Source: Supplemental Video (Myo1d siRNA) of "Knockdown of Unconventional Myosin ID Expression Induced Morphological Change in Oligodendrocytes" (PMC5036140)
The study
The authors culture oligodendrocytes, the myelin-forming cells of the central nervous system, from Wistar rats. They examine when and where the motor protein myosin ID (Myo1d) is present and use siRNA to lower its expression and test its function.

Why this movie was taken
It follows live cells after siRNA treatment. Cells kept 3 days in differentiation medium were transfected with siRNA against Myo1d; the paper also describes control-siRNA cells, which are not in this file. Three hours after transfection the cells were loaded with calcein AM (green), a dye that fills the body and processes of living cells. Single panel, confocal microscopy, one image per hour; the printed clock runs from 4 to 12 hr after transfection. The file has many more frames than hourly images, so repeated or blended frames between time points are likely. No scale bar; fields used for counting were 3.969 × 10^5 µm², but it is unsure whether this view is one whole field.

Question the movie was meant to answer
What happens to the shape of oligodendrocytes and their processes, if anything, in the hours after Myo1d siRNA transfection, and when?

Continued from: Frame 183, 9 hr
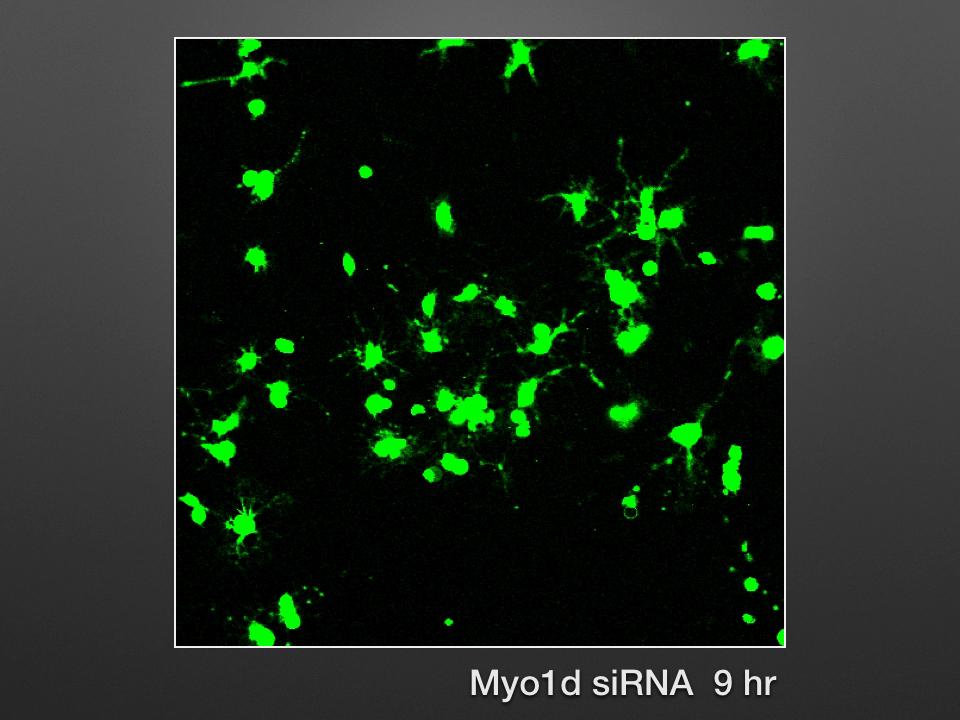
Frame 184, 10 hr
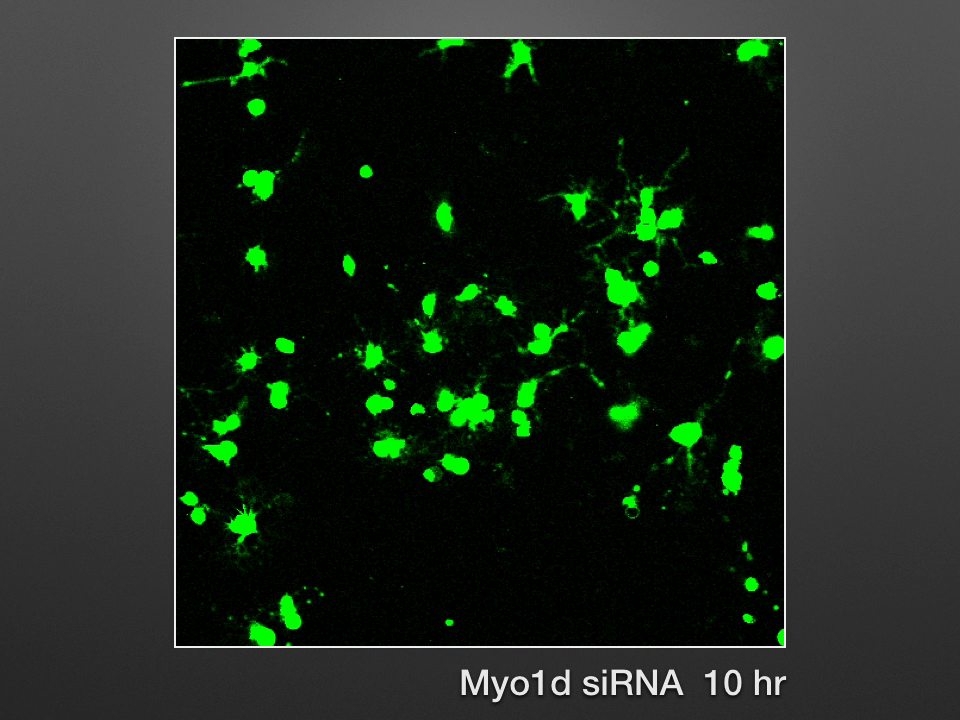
The oligodendrocytes are losing the little that remains of their arbors, and some bodies are still changing shape. Beside the lacy disc cell, an elongated body has narrowed at its waist and now appears as two separate smooth balls, as rounding or blebbing would produce. The disc cell's own soma has broadened over the small loops beside it and its remaining main branches are short spikes around a faint patch of former net; most of that net had already gone, so this is the end of a gradual loss. On the outer side of the central cluster, a spiny cell's thin spokes have become a few beads, and the fringed cell below it is smoother.

Because the disc cell's soma has stayed filled while its branches disappeared, local loss of process support still fits better than cell-wide leakage. Reduced Myo1d could weaken membrane–actin coupling, but calcein does not report either molecule. The upper-right group keeps its long branches, and control-siRNA arbors in the paper's other movie are mostly still full at 10 hr, so dye fading alone cannot easily explain the selective losses.

The hollow lobe's rim persists with little fading, which does not yet separate a vacuole from a leaked bleb, and the mottled cell's bright part remains filled.

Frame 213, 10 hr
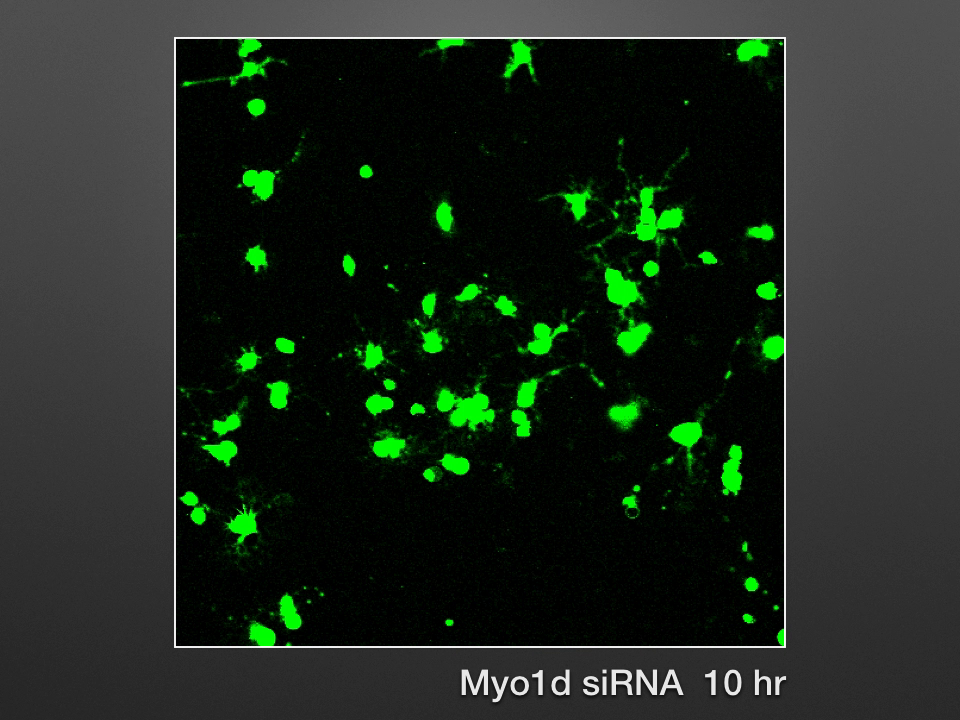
The oligodendrocytes have not changed: the same stubs, beads and bare somata are present and the clock still reads 10 hr. This is the held hourly image, so it cannot show whether the disc cell's remaining branches are stable.

The upper-right group needs a qualification, because I described it simply as keeping its long branches. Those branches still reach outward, but several are thin and beaded, much as the large cell's processes looked before they broke up. The group may therefore be failing later rather than resisting. The cell just right of the central cluster also keeps a long arched process, but its cytoplasm is unevenly spread: it is thin next to the soma, swollen partway along, nearly interrupted beyond that, and bright again at its far end. Such gaps between filled stretches fit narrowing at several points along the process, not simple dying back from the tip. If these processes fragment along their present paths by the next real hour, delayed failure becomes likelier; if they persist, the cells probably differ in siRNA uptake or stress tolerance.

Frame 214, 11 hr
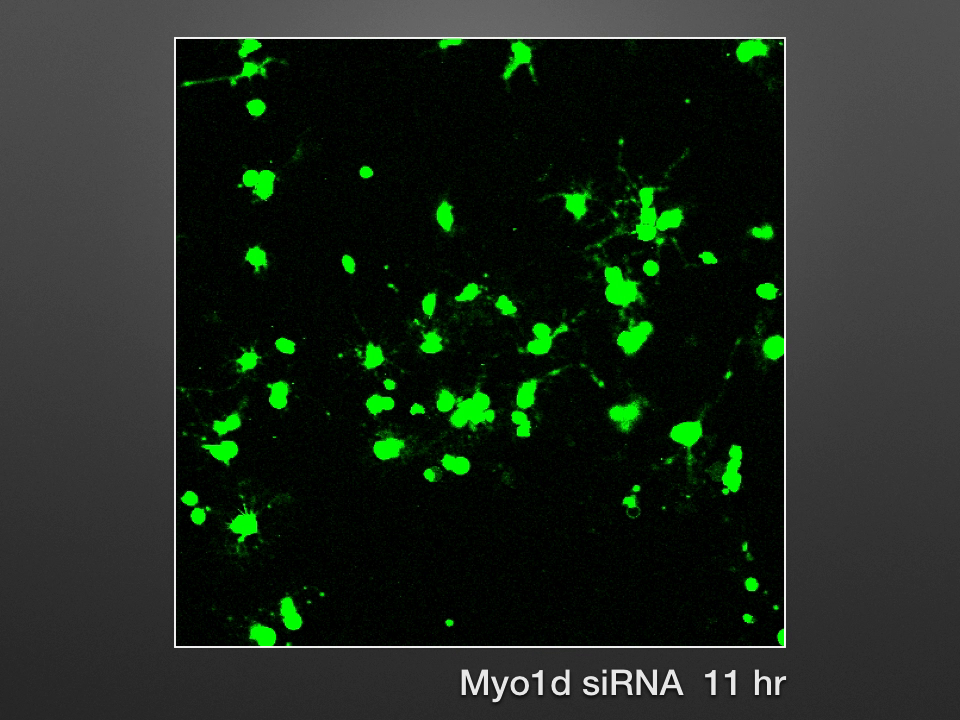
The oligodendrocytes are now losing processes slowly: most have few left, and this hour mainly thins the survivors. The upper-right group's long branches and the arched process beside the central cluster keep their paths, with somewhat dimmer or more broken links. Neither has collapsed, so the cells probably differ in siRNA uptake or stress tolerance, although slow delayed failure is still possible. The large cell's lower-left branch is fainter still, and a distal process in the upper left has become a diffuse smear.

The new event is a dim, mottled disc against the elongated, lobed body beside the large cell, which itself stays brightly filled. It resembles the dim side of the mottled cell, so both are probably swollen, dye-poor blebs, where membrane has come away from the actin cortex. Weaker membrane–actin linkage after Myo1d loss could favour this, but so could general injury. The hollow lobe's rim persists but has faded, weakening the case for a stable vacuole.

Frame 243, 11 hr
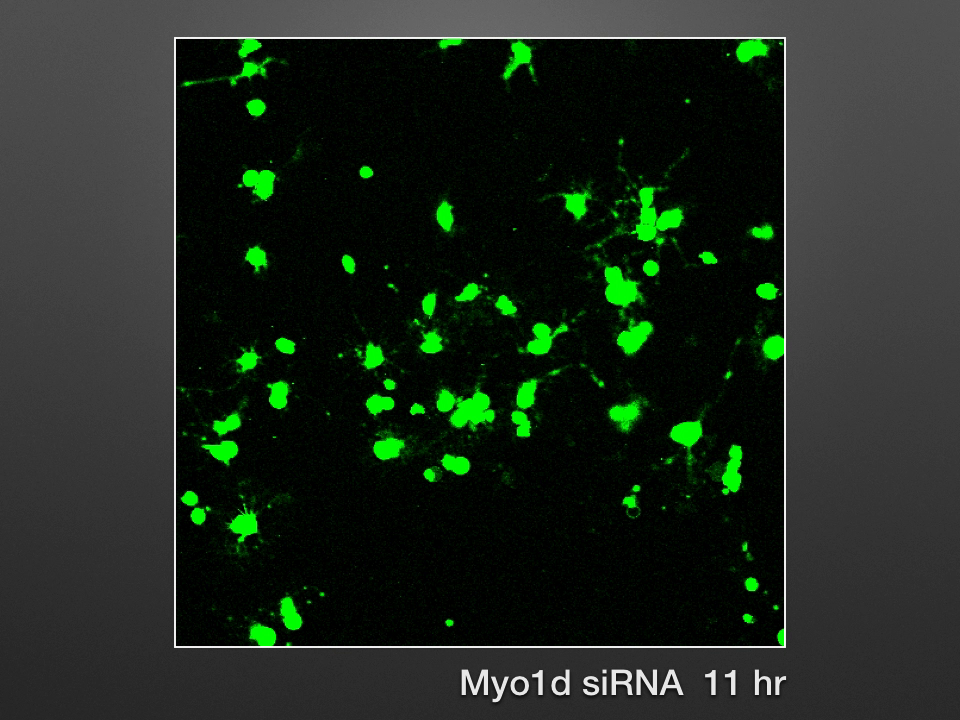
The oligodendrocytes have not visibly changed: the thinned branches, beads and bare somata are the same and the clock still reads 11 hr. This is the held hourly image, so it cannot show whether the surviving branches have stabilised.

The dim discs beside the lobed body and the mottled cell need care. An ordinary bleb stays open to the cell's cytoplasm, so calcein should enter it and it should not be much dimmer than the body it grows from. A bleb could be this dye-poor only if its neck had sealed and it had then leaked, or if it were mostly vacuole. A separate dying neighbour is harder to support for the disc beside the lobed body, because nothing filled with dye lay there an hour earlier; for the mottled cell, two touching cells remain possible. Blebbing would mean membrane coming away from the actin cortex, but dying cells bleb for many reasons, so this is weak evidence about Myo1d. Branch loss with somata still filled remains the firmer finding.

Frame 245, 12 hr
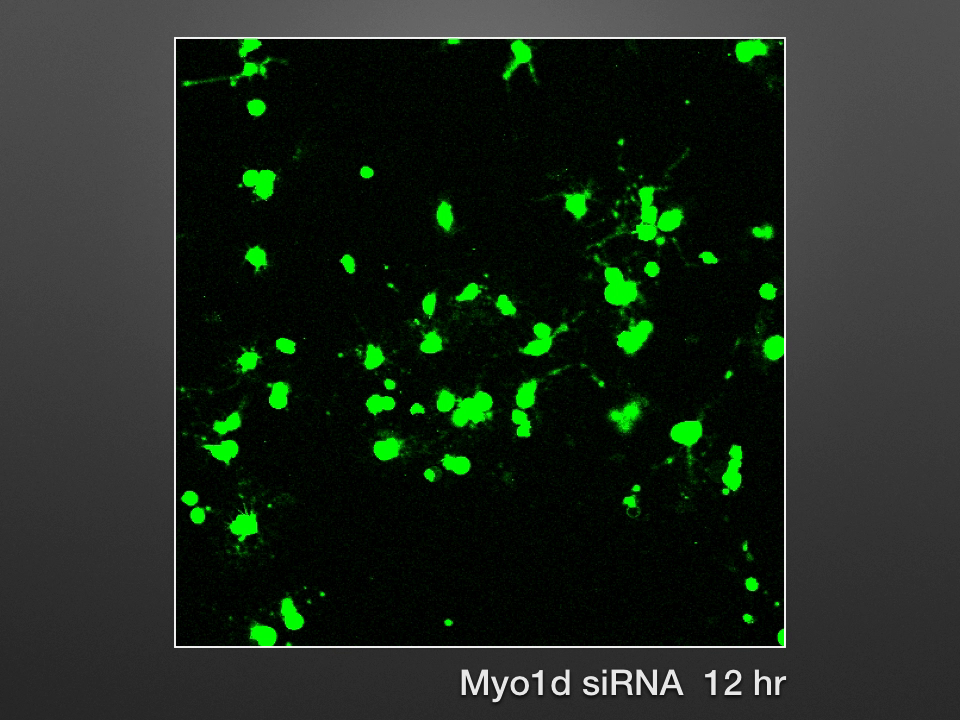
The oligodendrocytes end the movie losing very little more, because little is left, and show no sign of regrowth. The large cell's long process has all but vanished between its soma and one bead, which stays where it was, so fragmentation still fits better than withdrawal. In the upper-right group, the upward branch has broken into separate spots while the neighbouring oblique branch persists. That favours delayed failure for at least part of this group, which I had leaned toward calling tolerant. The arched process beside the central cluster still holds its path.

Most somata remain filled with calcein, so the arbors have failed well ahead of the cell bodies. Only about an eighth of the starting fine-process area remains, against about 85% in the paper's control-siRNA movie. The controls are not untouched: a few of them have dimmed through soma and arbor alike, so some cells fail there too. The dim disc beside the lobed body has lost more than half its signal, as a leaking sealed bleb would; the hollow lobe's rim remains but is fainter.

Twelve hours is early for siRNA to deplete an existing protein unless Myo1d turns over quickly. Lost membrane–actin support is plausible. The control makes transfection, dye or light stress alone unlikely, but one field of each cannot exclude an off-target effect of this siRNA or a difference between cultures.

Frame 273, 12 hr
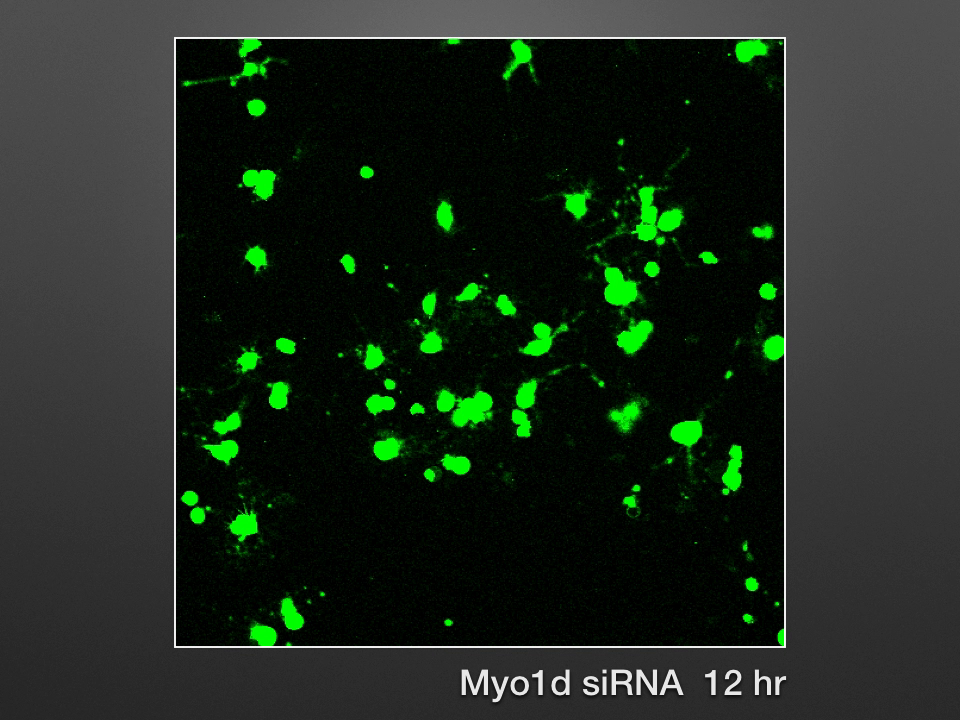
The oligodendrocytes have not changed: the same bare somata, beads and few surviving branches are present and the clock still reads 12 hr. This is the held final image, so it cannot show whether the remaining processes would fail or recover.

Not every arbor is gone. A cell at the top edge still has short, well-filled forked branches, and one in the upper left corner keeps a long, largely continuous process, although its shaft is dim, so some cells retain connected cytoplasm well away from the soma. They may have taken up less siRNA, tolerated stress better, or belong to another glial type.

Retained calcein in the bare somata shows that their membranes still hold dye, not that the cells are healthy. The main loss began between 5 and 6 hr, before much Myo1d protein is likely to have gone. Control-siRNA arbors did not collapse then, so shared handling stress is a poor explanation; either Myo1d turns over fast, or this siRNA or culture had some additional early effect.

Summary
Cultured oligodendrocytes spread their myelin-forming machinery as a branched arbor, in which microtubules generally support main branches and actin shapes fine twigs and edges. Myo1d could couple actin to membrane: in gut epithelium it binds both actin and membrane phosphoinositides (PMC6176994). Calcein shows only connected, dye-retaining cytoplasm, not these molecules.

At 4 hr most cells have elaborate arbors, though some are already round. At 5 hr only a few thin links have failed. By 6 hr the loss is widespread: twigs bead, the large cell's long process breaks along its path and the lacy disc cell's net fades. Between 6 and 8 hr many cells lose secondary branches and become smooth bodies, some with rounded bulges. Loss then slows; by 9–10 hr the disc cell has only stubs, and at 12 hr a branch of the upper-right group is broken into spots. Many processes fragment along fixed paths rather than reeling in. Most somata stay filled, so arbors fail before cell bodies. No regrowth is visible.

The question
After Myo1d siRNA transfection, oligodendrocytes lose fine processes first, then larger branches, and many end as smooth, rounded or lobed somata. Loss is slight at 5 hr, fastest from 5 to 8 hr and slow but continuing to 12 hr; the 5, 6, 8 and 12 hr frames show this best. Fine-process area falls to about 45% of its starting value at 7 hr, 21% at 9 hr and 13% at 12 hr. A few cells keep processes.

The movie answers what happens and when clearly, within hourly sampling and with dimming that may exaggerate the loss of thin processes. In the paper's control-siRNA movie about 85% of the fine-process area remains at 12 hr and most arbors keep their form, although a few cells dim as a whole. Transfection, dye and light stress alone are therefore unlikely. Whether loss of Myo1d itself is responsible is still only partly answered: there is one field of each treatment, no protein measurement, and an onset early enough that an off-target effect of this siRNA remains possible.

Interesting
1. Swellings along the large lower-right cell's long process become separate calcein-filled spheres by 7 hr, and several remain at 12 hr, while others dim. The largest sphere beside them was already a rounded body at 4 hr, so not all are new fragments. Their membranes probably resealed; injured axons also form spheroids before they disintegrate (PMC7508847). I am fairly confident of the persistence, less of the resealing. Membrane-labelled imaging every minute, calcium imaging and calpain inhibition could test how they form.

2. The same cell's soma becomes smoother and plumper as its branches fail; its bright outline grows by about 17% between 6 and 12 hr. Some cytoplasm may flow back even while the distal process breaks in place, or the cell may be swelling or rounding up. I am moderately sure of the shape change and unsure of its cause. Three-dimensional volume measurements with actin and microtubule reporters would separate these.

3. Neighbouring cells fail at very different times: a top-edge cell still has forked branches at 12 hr, while some small cells in the upper left were bare balls by 6–7 hr. siRNA uptake, maturity or cell type could explain this. The difference is clear; the cause is a guess. Fluorescent siRNA, followed by Myo1d and lineage-marker staining of the same cells, alongside controls, would test it.

